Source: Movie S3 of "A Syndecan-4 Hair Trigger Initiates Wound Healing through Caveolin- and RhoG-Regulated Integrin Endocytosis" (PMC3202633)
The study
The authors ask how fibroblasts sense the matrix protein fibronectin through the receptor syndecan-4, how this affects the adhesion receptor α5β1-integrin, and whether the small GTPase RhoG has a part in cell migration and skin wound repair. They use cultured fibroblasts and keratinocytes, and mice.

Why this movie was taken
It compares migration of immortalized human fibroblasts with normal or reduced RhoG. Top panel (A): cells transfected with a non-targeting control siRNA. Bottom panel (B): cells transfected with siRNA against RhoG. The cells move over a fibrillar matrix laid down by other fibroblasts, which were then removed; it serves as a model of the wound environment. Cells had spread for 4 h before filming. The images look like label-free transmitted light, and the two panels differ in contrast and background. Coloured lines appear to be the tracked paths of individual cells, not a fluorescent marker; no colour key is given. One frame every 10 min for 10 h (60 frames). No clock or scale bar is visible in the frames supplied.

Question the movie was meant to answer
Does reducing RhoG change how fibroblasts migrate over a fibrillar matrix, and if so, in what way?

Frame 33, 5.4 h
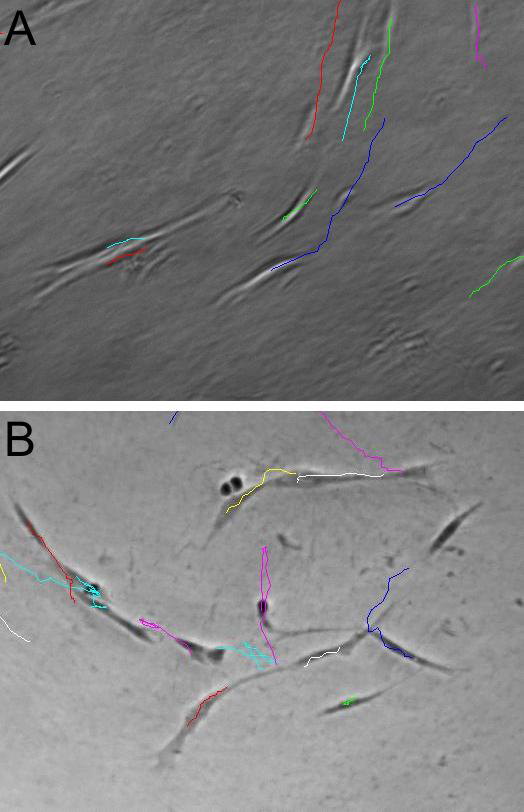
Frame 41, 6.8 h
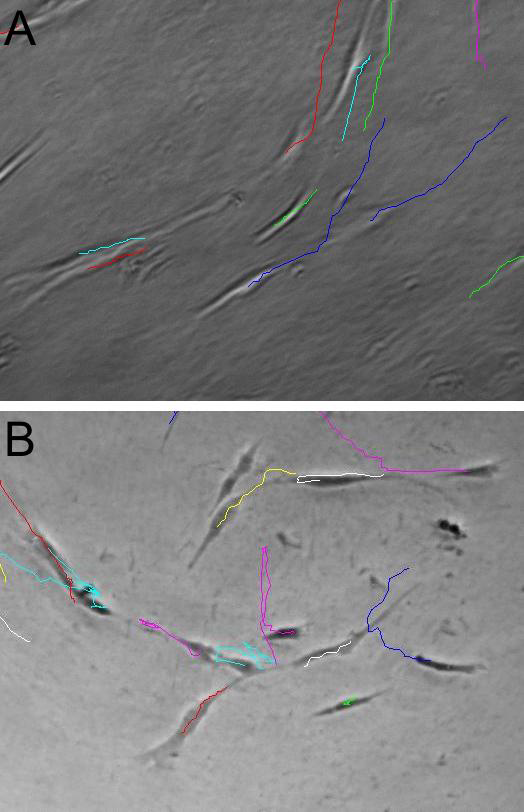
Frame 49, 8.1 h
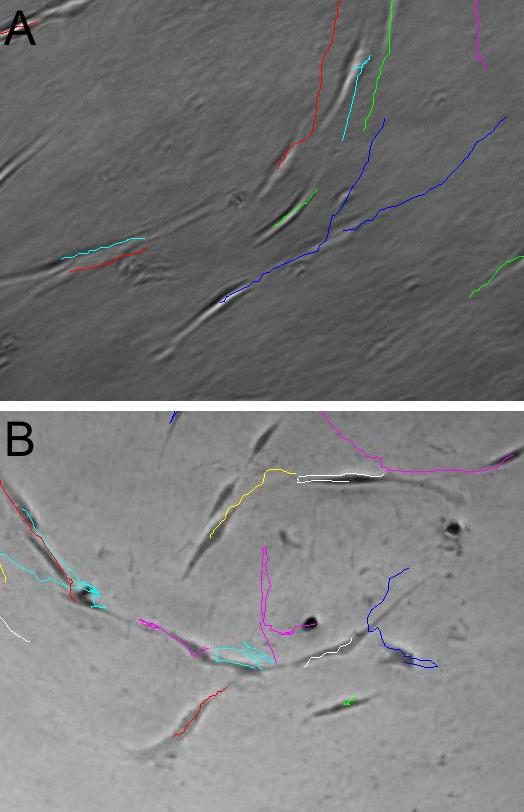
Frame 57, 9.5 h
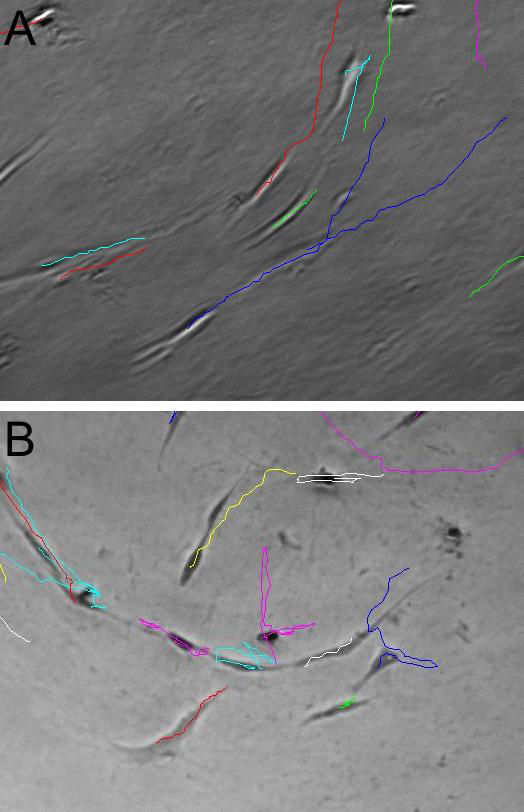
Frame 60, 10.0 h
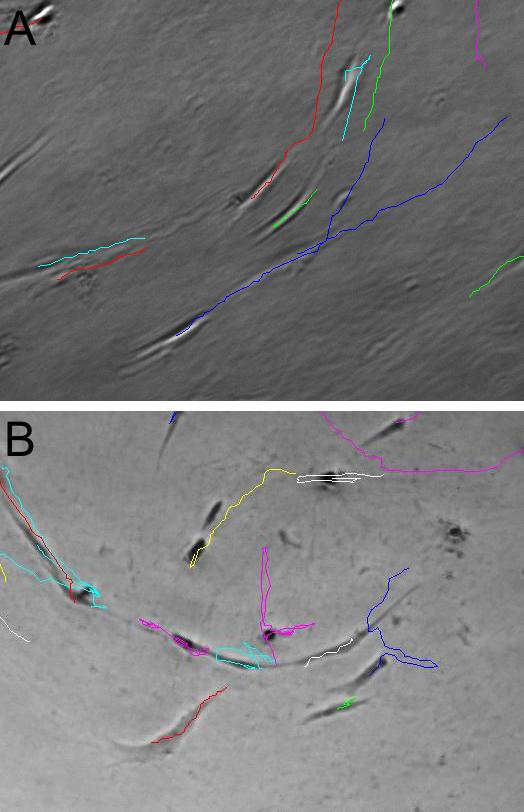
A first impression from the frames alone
A neighbour's long process runs along the corridor an earlier cell crawled down. From about 5.1 h a thin straight process extends away from the arched pair and persists to 10 h. It lies close to the line occupied by the forked cell's body and path during the first 1–2 h. Inference: both cells used the same fibril, or the first cell left fibronectin, membrane remnants or realigned matrix that guided the second. Self-made or shared trails would be a form of spatial memory, and they could make paths depend on each other.

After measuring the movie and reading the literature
New cell arm runs beside, not along, corridor
In the one case examined, a thin arm slowly grown by a fibroblast runs parallel to where a neighbouring cell had earlier lain but clearly to one side of it, so this movie gives no evidence that it followed the neighbour's trail.

The question is whether one RhoG-depleted fibroblast reached out along a lane that another had just used. This is one process from one pair of cells. What lies beneath it cannot be tested: there is no matrix or membrane label, and the 5x NA 0.15 objective would not show a fibril or trail.

The arm is real. It appears where the arched and forked cells meet at about 3.4-3.9 h, earlier than first reported, and lengthens outward until at least about 8.1 h. No line is detectable there beforehand. When the forked cell leaves, the arm stays with the arched cell. This makes it a leading process rather than a retraction fibre, although which cell started it is uncertain.

The shared lane is not real in this pair. The arm is nearly parallel to the earlier cell (41 deg against 38-46 deg), which explains the impression from small stills. At full resolution it lies 13-21 px from that cell's axis; the body was 12-15 px wide in frames 1-7, and wider, with a narrow margin, at frame 9. Across four thresholds the overlap is 0-17%, all near the base, while the same path shifted 17 px into the corridor overlaps 100%. Drift of at most about 1.3 px cannot produce this. The first reader named a clear offset as refuting, and it is met. Evidence the other way is the matching angle, the basal overlap, and a young line 2-6 px nearer the corridor; a 5 px shift still gives only 20% overlap at most.

The control panel holds one case of a second path converging to about 2-4 px from an earlier cell's path. It shows that coincidence can be detected here. It does not show its cause, and I did not count other pairs, so nothing follows about RhoG.

The best explanation is that the arched cell extended its own process roughly along its own axis. Guidance by one of many parallel fibrils, as Figure S4 would suggest, is inferred. A trail effect acting beyond the cell's edge is not excluded but has no specific support.

The paper plots origin-aligned paths, speed and persistence, and nothing on shared lanes was found in the passages read. Guidance of single protrusions by fibres is known, and fibroblast tracks and footprints as spatial memory are published with labels. No other movie of the paper can test the point. Nothing new remains.

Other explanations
1. Both cells on the very same fibril (about 3%). For: near-identical angle. Against: 13-21 px lateral offset, no overlap beyond the base. Separate parallel fibrils remain allowed.
2. Trail, membrane remnant or realigned matrix left by the first cell (about 4%). For: known in fibroblasts; overlap at the base; the young line was 2-6 px nearer the corridor. Against: even with a 5 px shift and the most permissive mask, overlap is 20% at most. The lack of a visible line before frame 20 is weak evidence, since a submicron deposit would be invisible.
3. Retraction fibre of the forked cell (about 5%, onset only). For: it starts where that cell sits, opposite its later movement. Against: it lengthens outward over about 4 h and stays with the other cell.
4. New polarity after cell contact or release (about 20% as a contributor to timing, compatible with the main explanation). For: the process starts as the forked cell swings away. Against: one event, not testable here.
5. Drift, track-drawing or display artefact (under 2%). Drift at most about 1.3 px; the line is visible in unprocessed frames, separate from the blue track.

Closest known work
PMC5662575 (opened): individual protrusions follow local fibre orientation. Nearest to what the movie supports; differs in using synthetic fibres and HT-1080 and 3T3 cells. Nothing is left as new beyond one unlabelled example.
PMC10431708 (opened): migrating cancer-associated fibroblasts leave beta5-integrin-anchored membranous tracks that cancer cells follow, called a spatial memory. Nearest to the first reader's inference; differs in that tracks were labelled, removed as a control and lay under the followers.
PMC8257581 (opened): cells leave long-lived footprints, including fibronectin and laminin, that bias later movement; printed lines, mostly MDCK cells.
PMC10198726 (not opened, search listing only): leader neural crest cells remodel fibronectin for trailing cells.
PMC3202633 (source, opened): same movie; persistence and speed only.

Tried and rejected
Row-by-row darkest-pixel line fit: rejected because fixed debris dots corrupted it; replaced by a minimum-cost trace with the nearer dot masked. Background structure tensor as a stand-in for fibril direction: coherence too low. Tip length after frame 52: debris crosses the line. First control-panel lane distances used wrong coordinates and returned nothing; redone in a check, where pixels next to the first path were excluded, so distances below 2 px cannot be read. Fourth drift box ignored because it decorrelated. Physical units not used: no scale bar and possible resizing.

